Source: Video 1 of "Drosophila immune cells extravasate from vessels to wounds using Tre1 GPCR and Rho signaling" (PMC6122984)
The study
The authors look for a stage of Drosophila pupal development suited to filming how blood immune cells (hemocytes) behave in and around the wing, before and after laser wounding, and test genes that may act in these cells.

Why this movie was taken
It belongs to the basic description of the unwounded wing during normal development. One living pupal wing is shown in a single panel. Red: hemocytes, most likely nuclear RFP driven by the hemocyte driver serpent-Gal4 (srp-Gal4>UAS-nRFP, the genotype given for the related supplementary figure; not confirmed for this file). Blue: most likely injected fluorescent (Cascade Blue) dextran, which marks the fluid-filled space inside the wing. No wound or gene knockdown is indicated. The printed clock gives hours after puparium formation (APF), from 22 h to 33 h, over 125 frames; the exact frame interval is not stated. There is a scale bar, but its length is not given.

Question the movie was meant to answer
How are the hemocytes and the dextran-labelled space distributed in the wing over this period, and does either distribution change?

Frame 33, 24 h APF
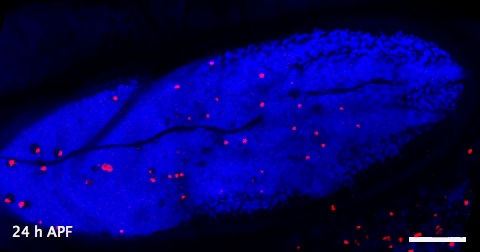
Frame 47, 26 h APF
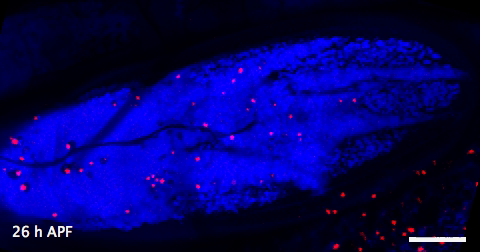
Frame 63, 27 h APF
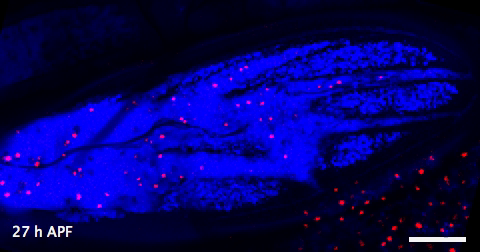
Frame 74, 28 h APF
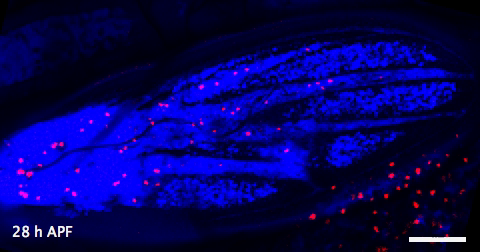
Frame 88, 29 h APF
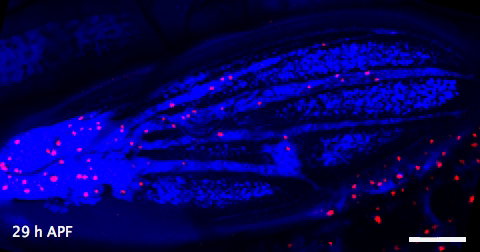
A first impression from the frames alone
Intervein lumen becomes a lace of dextran that hemocytes leave long before the dextran does, and its texture inverts from dark pillars in fluid to bright pockets in tissue. Seen: at 22–25 h the mottling is small dextran-free spots in continuous fluid. By 28–33 h the same territories hold bright granules in a dark background, while nuclei are almost absent from them. Inference: the lumen may cross a connectivity threshold. Pillars joining the two sheets would first exclude whole hemocytes, like a sieve, and only later isolate fluid pockets. That would confine immune cells to veins well before the epithelia seal. Established: basal projections link the two sheets before re-apposition. Alternatives are dextran trapped in isolated pockets from early on, or dextran taken up by epithelial cells.

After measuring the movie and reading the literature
Wing regions lose immune cells before fluid
In one filmed fly pupal wing, blood cells stopped entering the four closing regions between distal veins (0 of 72, then 0 of 58 track fragments) hours before the dextran-labelled fluid there faded to half; what keeps the cells out is untested.

Between 22 and 33 h the pupal wing turns from one fluid-filled bag into veins separated by tissue. The source treats loss of fluid and loss of blood cells from the regions between veins as one event. In its own movie they come hours apart. Why is not settled: membranes, gap height and exchange were not imaged, and there is one wing.

Four distal territories were followed. Early on, 13 entries were counted among 47 track fragments (frames 31-46); then 8 among 57; then none among 72 and none among 58 from frame 63. Fragments are not distinct cells. Pasted-in nuclei were found 200 times of 200, so the detector is not blind there. Dextran contrast halves only at frames 96-117. In L3-L4 and behind L5 that is 4.2 and 4.6 h after the last nucleus; the L4-L5 figure, 4.75 h, hangs on one fragment. The L3 vein peak stays bright meanwhile, though L5 dims.

The first reader needs three corrections. L2-L3 was nearly empty from the start. The change from dark spots in fluid to bright spots in tissue is gradual, crossing near 30 h in two territories, well after the cells have gone, but earlier in others. The connectivity threshold is not supported: fragmentation depends on the threshold chosen, and sampling is about 3.5 um.

A dark rim also forms around the lace. Beside L3 its brightness relative to its flanks falls from 0.84 to 0.32 between frames 45 and 65. Is it the lace or this fence that excludes cells? At the proximal nose of the L3-L4 island, leading nuclei sit at or just ahead of the lace front as it moves from x=388 to 312. One probable cell retreats at frames 36-47 before any continuous rim. But a partial notch is present by frames 50-54, a few nuclei overlap the edge, and in two other territories the last nuclei sat in texture as strong as their surroundings. Mild lace therefore does not exclude cells, and lace and rim may act together. Being carried by tissue, or preferring veins, also remains possible.

Links between the sheets are known, and apposition makes the vein lumen; neither paper, in passages read, times cells against fluid. Fig S1 shows the islands without comment. New is the order, seen once. Decisive tests are membrane-labelled z-stacks across the front, photobleaching of islands before and after rim closure, and graded tracer sizes.

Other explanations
(a) Fence: the rim along veins and around the nose keeps cells out, lace incidental. For: rim deepens at f50-65, when the last nuclei leave L3-L4 and as those behind L5 go, and a partial nose notch exists by f50-54. Against: one probable cell retreats at f36-47 before it; behind L5 the vein-side rim is still shallow (0.71 at f60) when the last core nucleus is seen at f62; no L4-L5 rim at f40 (0.95), but that rests on one fragment. About 0.3.
(b) Active preference for veins, crowding or proximal tissue flow. For: detected nuclei rise from 41 to 88-95, many proximal; the nuclei could be carried with retracting tissue. Against: they stay at the lace front for about 2 h rather than dispersing. Not excluded; about 0.2.
(c) Lace is dextran inside epithelial cells, or sealed pockets from early on. For: tissue background rises 24 to 63 from f60 to f120. Against: lace grows continuously out of lumen and fades while background rises. Between-frame texture correlation is mostly 0.4-0.8 at 5 min (as low as 0.14 late) and lower at longer lags, unreadable because of motion and sampling. About 0.08; late pockets remain possible.
(d) Artefact of detection, saturation or bleaching: recall 200/200; L3 vein peak about 200 throughout while lace fades. Hinge saturates near 253 and L5 vein signal itself falls 252 to 181 from f80 to f125, so dextran amounts cannot be compared absolutely and part of the fading may be shared. Under 0.03 for exclusion.

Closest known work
Nearest: PMC6122984 (opened, source): hemolymph and hemocytes become vein-restricted together. What is left as new is only the order: cells first, dextran 4-5 h later, with a rim around each island.
PMC10897427 (opened by passages): IPAN protrusions link the sheets, 13-24 h; bundles flanking future veins disassemble, higher-order bundles gather mid-intervein; hemocytes visible. Similar anatomy to lace plus rim; no dextran or exclusion timing in passages read.
PMC3605110 (opened by passages): vein lumen forms by basal apposition of interveins at 20-24 h with beta-integrin/F-actin; fixed tissue; hemocytes seen in lumen in one mutant; no timing of cells against fluid.
PMC11058509 (opened by passages): apposition phases only. PMC6113741, PMC6035286 (opened by passages): nothing relevant found. PMC11856899 (abstract only): butterfly hemocytes along wing veins. Fristrom et al. 1993 was not available and could contain the anatomy.

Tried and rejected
Connectivity threshold by largest bright cluster: threshold-dependent. Granule persistence: confounded by motion and upsampling. Mesh size by autocorrelation: no stable side peak. Texture test after f70: confounded, narrow veins score as textured. Late L2-L3 mask hits: traced to veins at the mask edge. Use of L4-L5 as evidence that emptying precedes the rim: withdrawn, one fragment. Claim that the nose rim begins only at f58: withdrawn, a partial notch is seen at f50-54.

